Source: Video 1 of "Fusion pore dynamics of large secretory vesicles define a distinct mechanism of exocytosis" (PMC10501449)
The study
The authors film salivary glands dissected from third-instar Drosophila larvae and kept alive in culture medium. These glands naturally secrete "Glue", an adhesive mucin cargo carried in vesicles several micrometres wide. They study the fusion pore, the opening joining a fused vesicle to the gland lumen, and what controls it.

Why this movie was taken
It is part of the basic description of secretion in wild-type, untreated glands. Glue-GFP (Sgs3-GFP, green) marks vesicle content; LifeAct-Ruby (magenta) marks F-actin and is used as an indicator of actomyosin. Top row: one event by spinning-disk confocal, a frame every 16 s. Bottom row: another event processed by SRRF super-resolution, a frame every 10 s. Columns, left to right: LifeAct-Ruby, Glue-GFP, merge. Each row has its own clock (mm:ss, relative to fusion, which the authors place at the second frame), running from -00:16 to 05:20 (top) and -00:10 to 05:30 (bottom). Images are projections of several planes. Scale bars 1 µm.

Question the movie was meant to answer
What happens to a single vesicle, its content, its opening and the F-actin around it before and after fusion, and when?

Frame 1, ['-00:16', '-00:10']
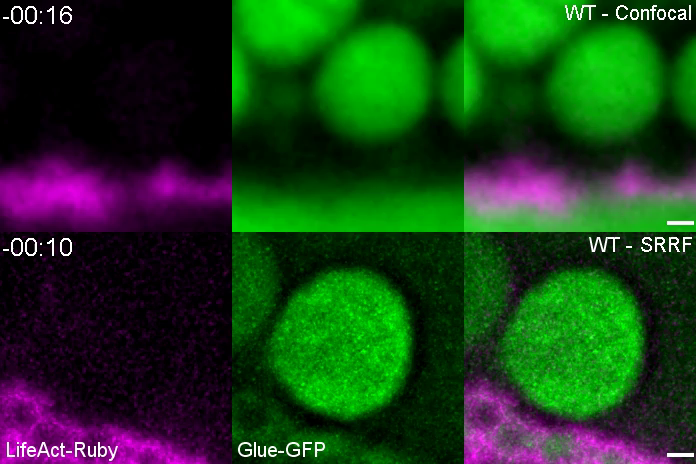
These larval salivary gland cells store Glue mucins in giant secretory vesicles, which release their cargo by fusing with the apical membrane that lines the gland lumen. In earlier work on this gland, fusion lets apical membrane components reach the vesicle. Rho1 and the formin Dia then build an actin coat, and myosin II contracts it to squeeze the viscous cargo out. That export depends on the fusion pore, the only passage between vesicle and lumen. The movie asks when the pore opens, how wide it gets and how its behaviour relates to content loss and F-actin.

Both vesicles are still unfused and full. Each is rounded, about 4 µm across in the confocal event and 5 µm in the SRRF event, and evenly filled with Sgs3-GFP, with no opening toward the lumen. LifeAct marks the apical cortex but forms no shell around either vesicle, so the actin coat has not been recruited. The SRRF vesicle lies almost against the cortex, while the confocal one shows a narrow gap, probably cytoplasm it must still cross. Sgs3-GFP already fills the lumen beside the confocal vesicle, so this gland has been secreting, and neighbouring vesicles wait their turn.

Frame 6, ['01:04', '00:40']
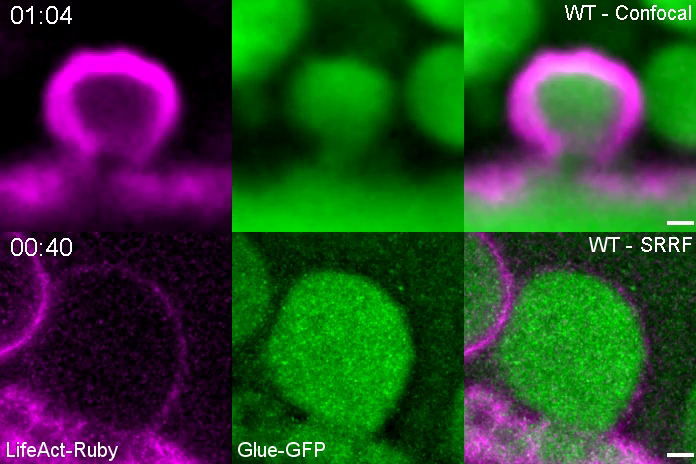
Both vesicles have fused, opened a wide pore and begun building an actin coat, and the confocal one is already squeezing. At fusion each vesicle swells by roughly 10% in diameter and points a tip at the apical surface; similar swelling in this gland was put down to hydration of the mucin (PMC4686765). Sgs3-GFP then becomes continuous with the lumen through a gap in the cortical F-actin.

The pore starts widening first: the SRRF vesicle's neck reaches about 1.7 µm at 00:30, when LifeAct around it is at most a trace near the noise, so a dense coat is not needed for early expansion. F-actin is clear around the confocal vesicle at 00:32 and the SRRF vesicle at 00:40, consistent with signals reaching the vesicle membrane through the pore.

In the confocal event the coat intensifies within 16 s, and the gap between its arms peaks near 1.7 µm at 00:48. By 01:04 the coat is thickest opposite the pore, its outline is uneven, and the vesicle has shrunk and lost Glue. Myosin is unlabelled here, but in other work it reaches the vesicle about 25 s after F-actin (PMC4686765), which fits contraction by myosin starting about now. The neck has narrowed to about 1.1 µm but is still open. The SRRF vesicle remains nearly full. A neighbour shows F-actin on its side earlier, from 00:10, so coating follows each vesicle's own schedule.

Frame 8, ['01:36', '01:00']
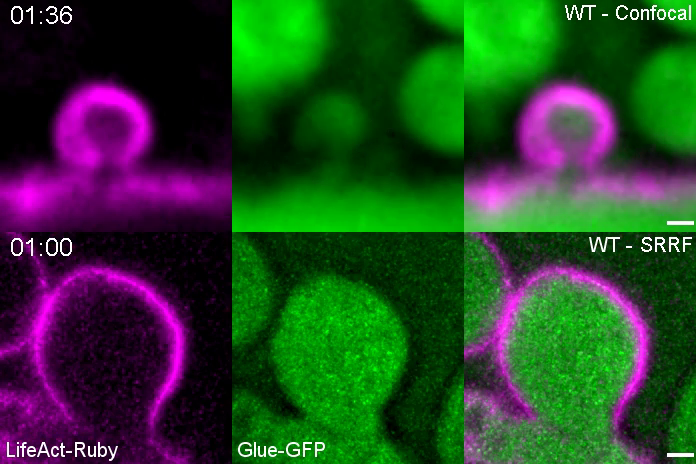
The confocal vesicle is expelling its Glue while its pore narrows. In 32 s its cavity contracts from about 3 to under 2 µm, and Sgs3-GFP fades well below that of the unfused neighbours, though a smaller vesicle also gives less signal in a projection. The F-actin shell stays thick as the vesicle shrinks, so the coat is probably shortening under myosin II. The gap between its two arms, already past its widest, narrows from about 1.1 to 0.6 µm, with only a faint Glue bridge left. The vesicle keeps its rounded shape instead of spreading into the apical membrane, so narrowing accompanies squeezing.

The SRRF vesicle is at an earlier stage: in 20 s its faint LifeAct signal becomes a continuous coat that ends at the neck and leaves the pore uncovered. Its Glue-filled neck has widened from about 2 to 2.6 µm, while its body has narrowed only slightly and its Glue is only a little dimmer. Coat assembly alone therefore does not close the pore; constriction probably comes with contraction.

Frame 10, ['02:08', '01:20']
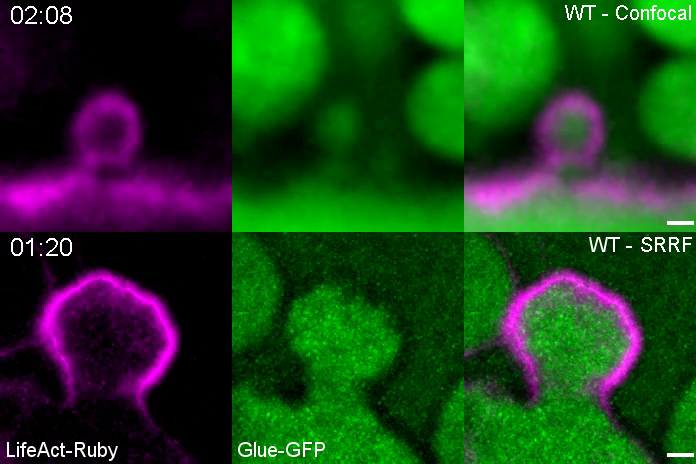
The SRRF vesicle has now begun to squeeze, and its pore narrows soon after. Its coat thickens and brightens while the rounded outline turns angular from 01:10, with the neck still about 2.5 µm wide. By 01:20 the Glue-filled body has shrunk from about 5 to 4 µm and its edge is scalloped, as if uneven actomyosin tension were crumpling the membrane inward. The neck has narrowed to about 2 µm but stays broadly open, so cargo can leave, and the vesicle's total Glue signal has more than halved since 01:00. This supports the earlier idea that constriction comes with contraction rather than coat assembly.

The confocal vesicle is finishing its squeeze. Its F-actin ring shrinks from nearly 4 to under 3 µm, mostly in the first 16 s, and its total LifeAct signal falls by over 40% while the cortex dims much less, so actin is probably disassembling as the coat contracts, though a small focus shift could add to the loss. In another gland cell type, full coat contraction needs actin depolymerisation as well as myosin II (PMC4359923). The coat's arms now meet at the base, and a short F-actin stalk links it to the cortex. A small Glue remnant persists inside, with at most a trace of Glue near background leading to the lumen; the pore is either closed or too narrow to resolve.

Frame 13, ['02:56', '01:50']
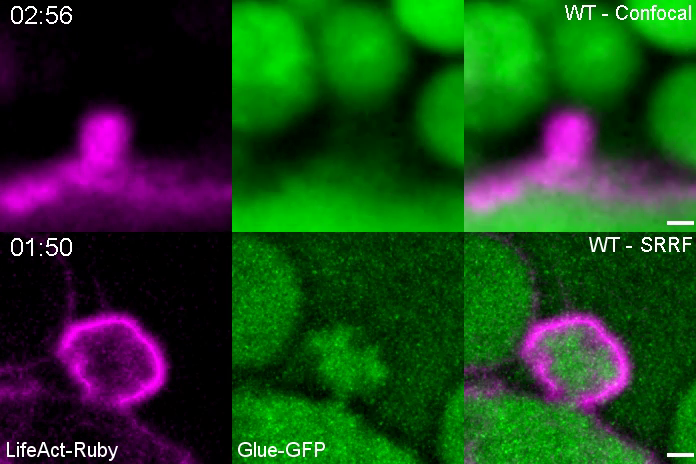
The SRRF vesicle is squeezing hard, has expelled most of its Glue and has nearly shut its pore. Over 30 s the coat contracts from about 5 to 4 µm, the Glue inside falls from about 10 to 3.5 µm² in projection, and its total signal drops to roughly a tenth of that at fusion. The Glue-filled neck narrows from 2 µm to a barely resolved thread, fastest in the first 20 s, as the coat's arms converge at the base, so most cargo has left before the pore became unresolvable. The pore shrinks proportionally far more than the shell, so constriction may be a local process there as well as a result of overall shrinkage. The remaining Sgs3-GFP is star-shaped inside a smoother actin shell, probably because the vesicle membrane is folding inward rather than flattening into the apical surface. The left-hand neighbour has meanwhile lost much of its F-actin while staying round and full, so a vesicle bordered by F-actin need not squeeze, provided that F-actin is its own and not an overlapping vesicle's.

The confocal vesicle loses its last visible Glue by 02:40, so its pore probably stayed open below resolution, though GFP quenching could contribute. Its dim ring then collapses into an F-actin plug about 2 µm wide. The plug is brighter than the ring, but its total LifeAct signal rises only slightly from 02:08, so the actin has mainly been compacted, with little net assembly.

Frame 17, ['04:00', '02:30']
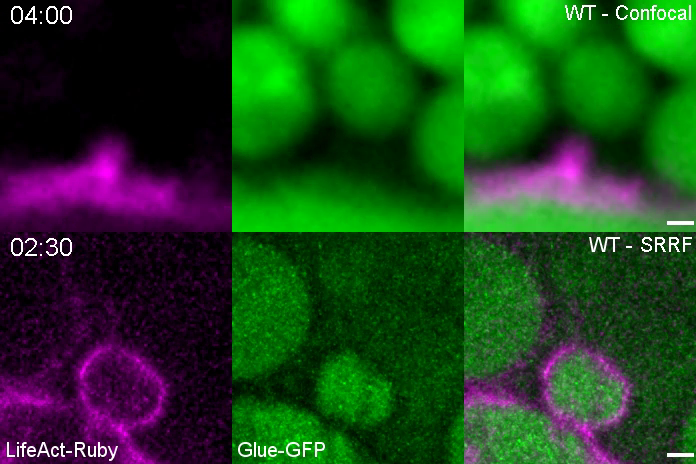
The SRRF vesicle has paused its squeeze and is relaxing around a last remainder of Glue, behind a closed or unresolvably narrow pore. From 02:00 its coat thins and dims: relative to the cortex, its total F-actin falls by about half by 02:30, so bleaching alone is unlikely and actin is probably disassembling. As it weakens, the star-shaped Glue fills out by about 20% into a smoother oval that follows the shell, although the shell itself shrinks slightly, from about 4 to 3.5 µm. The inward folds were thus reversible and probably held by actomyosin tension. No Glue bridge reappears, so the pore does not visibly reopen when the coat weakens, and almost no Glue leaves during the pause. The confocal ring also lost F-actin, but went straight on to collapse, so coat loss does not by itself stop a squeeze; a later step or the amount of actin left may decide.

The confocal vesicle is being cleared: its F-actin plug shrinks from about 2 to 1.5 µm tall and fades toward the cortex, consistent with actin turnover and, probably, retrieval of the crumpled membrane. A full neighbour that came into the plane above it moves about 1 µm toward the vacated site, still uncoated.

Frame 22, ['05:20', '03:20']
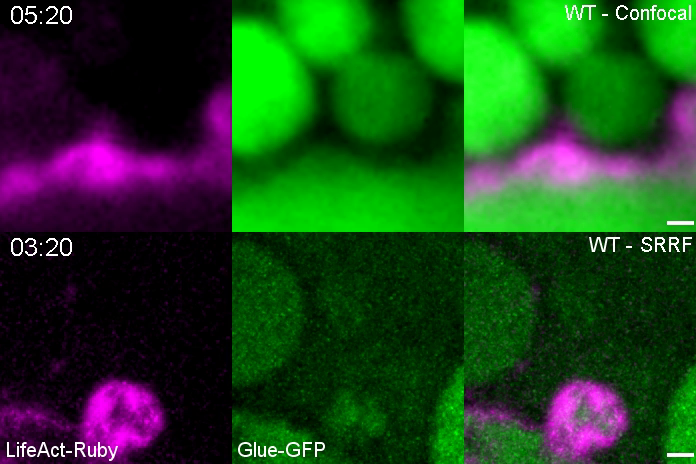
The SRRF vesicle ends its pause with a second squeeze, so a weakened coat can be rebuilt on the same vesicle. From 02:40 its thin coat thickens. By 03:00 bright F-actin-lined folds cut inward and split the smooth Glue oval into lobes, and by 03:20 dense F-actin fills most of the vesicle. The outer shell shrinks only from about 3.5 to just over 3 µm, so the cavity is probably lost mainly by membrane crumpling inward. Its Glue remainder falls to roughly 40% of its level during the pause; the sudden dimming at 03:20 overstates this, because cytoplasm, lumen and the left-hand neighbour all dim together as the display is rescaled. No wide neck reappears, so cargo probably leaves through a pore too narrow to resolve, although quenching remains possible. The rescaling coincides with a right-hand neighbour abruptly brightening and widening, probably because it has just fused: mature Glue vesicles can be acidic, which quenches GFP (PMC9813115), and opening to the lumen would relieve this.

In the confocal event, the F-actin plug flattens into the cortex but stays brighter than its surroundings, so clearance is slow. A nearby vesicle gains a coat by 04:32 and shrinks as its Glue fades, while the central neighbour remains full and uncoated. At 05:20 the left-hand neighbour abruptly brightens throughout and bulges slightly, much as the filmed vesicle did at 00:00, so it has probably just fused too.

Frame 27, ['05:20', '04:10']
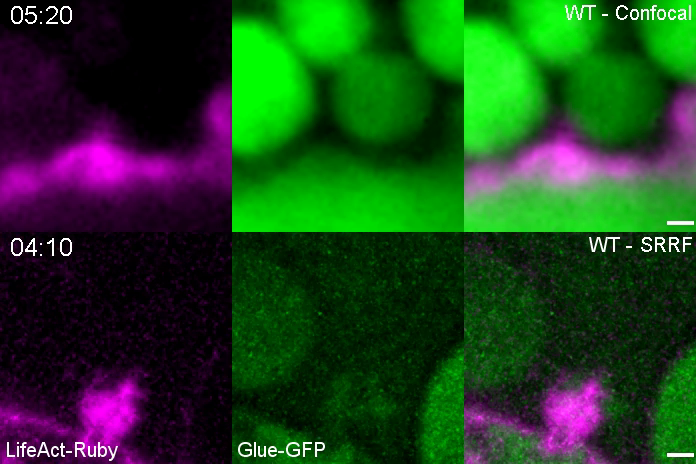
The SRRF vesicle finishes its second squeeze by collapsing into a compact F-actin plug, the same end state the confocal vesicle reached about a minute sooner after fusion. Its inward folds merge first: the cavity fills with F-actin and the last Glue lobes fade by about 03:50, while the shell stays round. The shell then gives way, from about 3 to 2.5 µm wide, and its cytoplasmic side turns ragged. The vesicle membrane is probably now crumpled into a mass interwoven with actin, with no lumen left to hold the outline smooth. The plug stays at the cortex, so the membrane has not visibly flattened into the apical surface.

The left-hand full vesicle dims only slightly over this interval and the lumen hardly at all, so the vesicle's loss is probably mostly export through an unresolved pore. No neck reopens. The right-hand neighbour is bright, full and still without a clear coat; if its abrupt brightening marked fusion, it is in the same full, uncoated interval that the filmed vesicle passed through. The confocal sequence has ended and its last frame is held, so its unchanged plug is not evidence of stability.

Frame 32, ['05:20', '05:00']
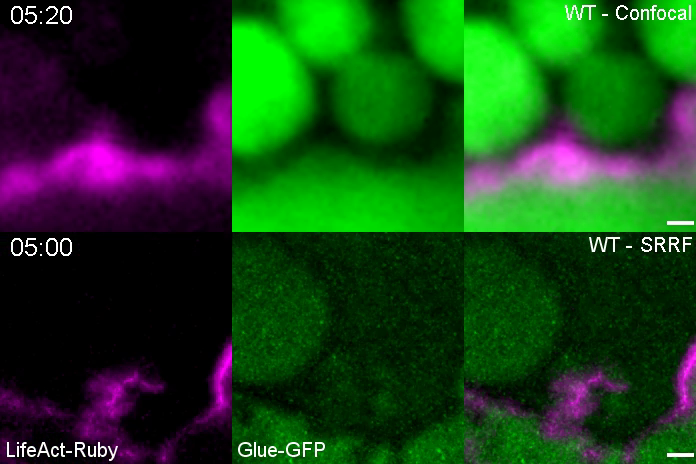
The SRRF gland cell is now reshaping the spent vesicle's F-actin plug while a neighbour goes through its own secretion cycle. From 04:30 the plug loosens: a spur on its cytoplasmic side lengthens into a hooked arm about 1 µm long, and the solid mass opens into a thin ridge by 05:00. F-actin probably turns over around membrane that is still crumpled, which fits later retrieval rather than flattening into the apical surface. The plug fades even relative to the cortex, but the display is rescaled to the brightening neighbour, so the loss is overstated.

The right-hand neighbour gains a faint coat at 04:20, about a minute after its abrupt brightening, that strengthens and joins the cortex by 05:00. That lag fits other work in this gland, where lumenal dye entered vesicles about 54 s, with wide scatter, before F-actin appeared (PMC10038153). Its Glue edge recedes, consistent with squeezing through an open pore. The left-hand vesicle, still full and now without a visible coat, drifts about 0.7 µm toward the vacated space. Faint Glue spots persist beside the plug, either remnants or out-of-focus vesicles.

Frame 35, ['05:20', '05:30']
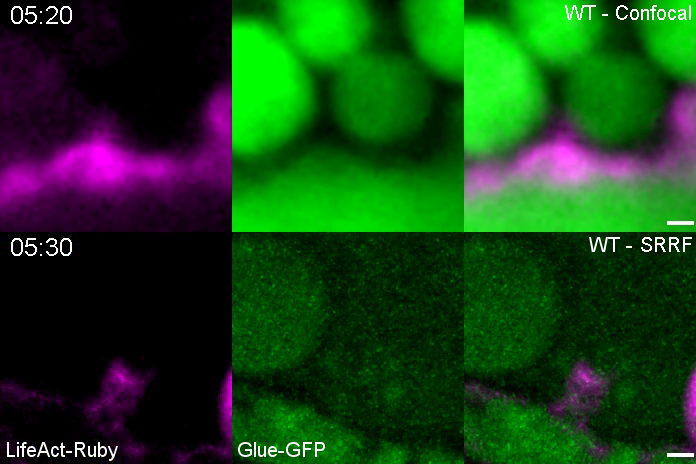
The SRRF gland cell is still remodelling the spent vesicle's F-actin plug and has not cleared it by the end of the movie. The hooked arm dims and mostly withdraws over 30 s, leaving a ragged lump about 2 µm wide, brightest on its cytoplasmic side and still joined to the cortex. The arm was therefore transient, which fits local actin turnover with crumpled membrane probably still present. Even now the vesicle does not visibly flatten into the apical surface.

The right-hand neighbour probably narrows its own pore. By 05:10 the F-actin flare linking its coat to the cortex is largely lost, and Glue in the adjoining neck recedes as the coat curves inward at its base. Most of this vesicle lies outside view, so tissue drift could contribute.

The left-hand vesicle stays full and no longer advances toward the vacated space. F-actin bordered it in the first minute but has long since faded, so it is either a vesicle that fused and stalled or one that never fused and lay beside another's coat. Either way, the secretion events beside it have not made it release its Glue.

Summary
Larval salivary gland cells secrete viscous Glue by fusing giant vesicles with the apical membrane and squeezing them, probably by myosin II contracting an F-actin coat. Before fusion both vesicles are full and uncoated. After fusion at 00:00 the vesicle swells slightly and the pore widens, reaching about 1.7 µm in the confocal vesicle at 00:48 and 2.6 µm in the SRRF vesicle at 01:00. F-actin is clear by 00:32 (confocal) and 00:40 (SRRF), sparing the pore. Squeezing is evident by 01:04 and 01:10–01:20 respectively, and the pore narrows as the vesicle shrinks.

The confocal vesicle's Glue bridge is at most a trace by 02:08 and its remaining Glue is gone by 02:40. Its coat loses over half its F-actin while contracting, then compacts into a plug that flattens into a still-bright cortical patch by 05:20. The SRRF pore narrows to a thread by 01:50, when roughly nine-tenths of the Glue signal has gone. Its coat weakens from 02:00, rebuilds from 02:40, and a second squeeze clears the remainder by about 03:50. The vesicle becomes a plug by 04:10, still being remodelled at 05:30. Neighbours brighten and gain coats on their own schedules, so each vesicle is controlled individually; one stays full after bordering F-actin fades.

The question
The movie answers the sequence clearly but the mechanism only partly. The vesicle fuses, its pore expands, F-actin coats it, the body and pore shrink together while Glue leaves, and the vesicle collapses into an actin-rich remnant. The early confocal frames (to 00:48) and SRRF 00:00–01:00 show expansion and coating; confocal 01:04–02:08 and SRRF 01:10–01:50 show constriction and most of the release; confocal 02:40–02:56 and SRRF 03:00–04:10 show final emptying and collapse. The vesicle crumples rather than visibly flattening into the apical surface, unlike the full-collapse event the same study shows, and unlike the membrane integration described earlier for this gland (PMC4686765).

With membrane and myosin unlabelled, the movie cannot establish complete pore closure, membrane fate or actomyosin's causal role. The study's companion movies support that role: myosin light chain surrounds a crumpling vesicle from about 00:45–01:00 and sinks with it into a compact ball, while vesicles with myosin II depleted or its activating kinase inhibited stay full. Two events at 10–16 s intervals cannot show typical timing.

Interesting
1. The SRRF pore reaches about 1.7 µm before a clear coat forms. Membrane tension, swelling Glue or sparse actin could drive expansion. I am fairly confident of the order, less so that actin is absent, because a trace near the noise may be there. Faster imaging with a membrane marker, plus acute actin inhibition or altered osmolarity, would test this.

2. From 01:20 to 01:50 the SRRF neck shrinks from 2 µm to a thread while the coat goes only from about 5 to 4 µm. Local constriction may preserve the vesicle's identity and keep its membrane out of the apical surface. The difference is clear; its cause is not. Tagged myosin, laser cuts at the neck and membrane-curvature protein knockdowns could separate local from global forces.

3. The SRRF coat loses about half its F-actin, its inward folds relax, then it rebuilds and expels the last tenth of the Glue with no visible neck. Pulsed Rho1 activity might drive repeated squeezing through a narrow pore. I am confident of the two phases here, but the confocal coat showed no such regrowth, so they may not be general. Rho1 sensors across many events and lumenal dye entry would test pulsing and pore patency.

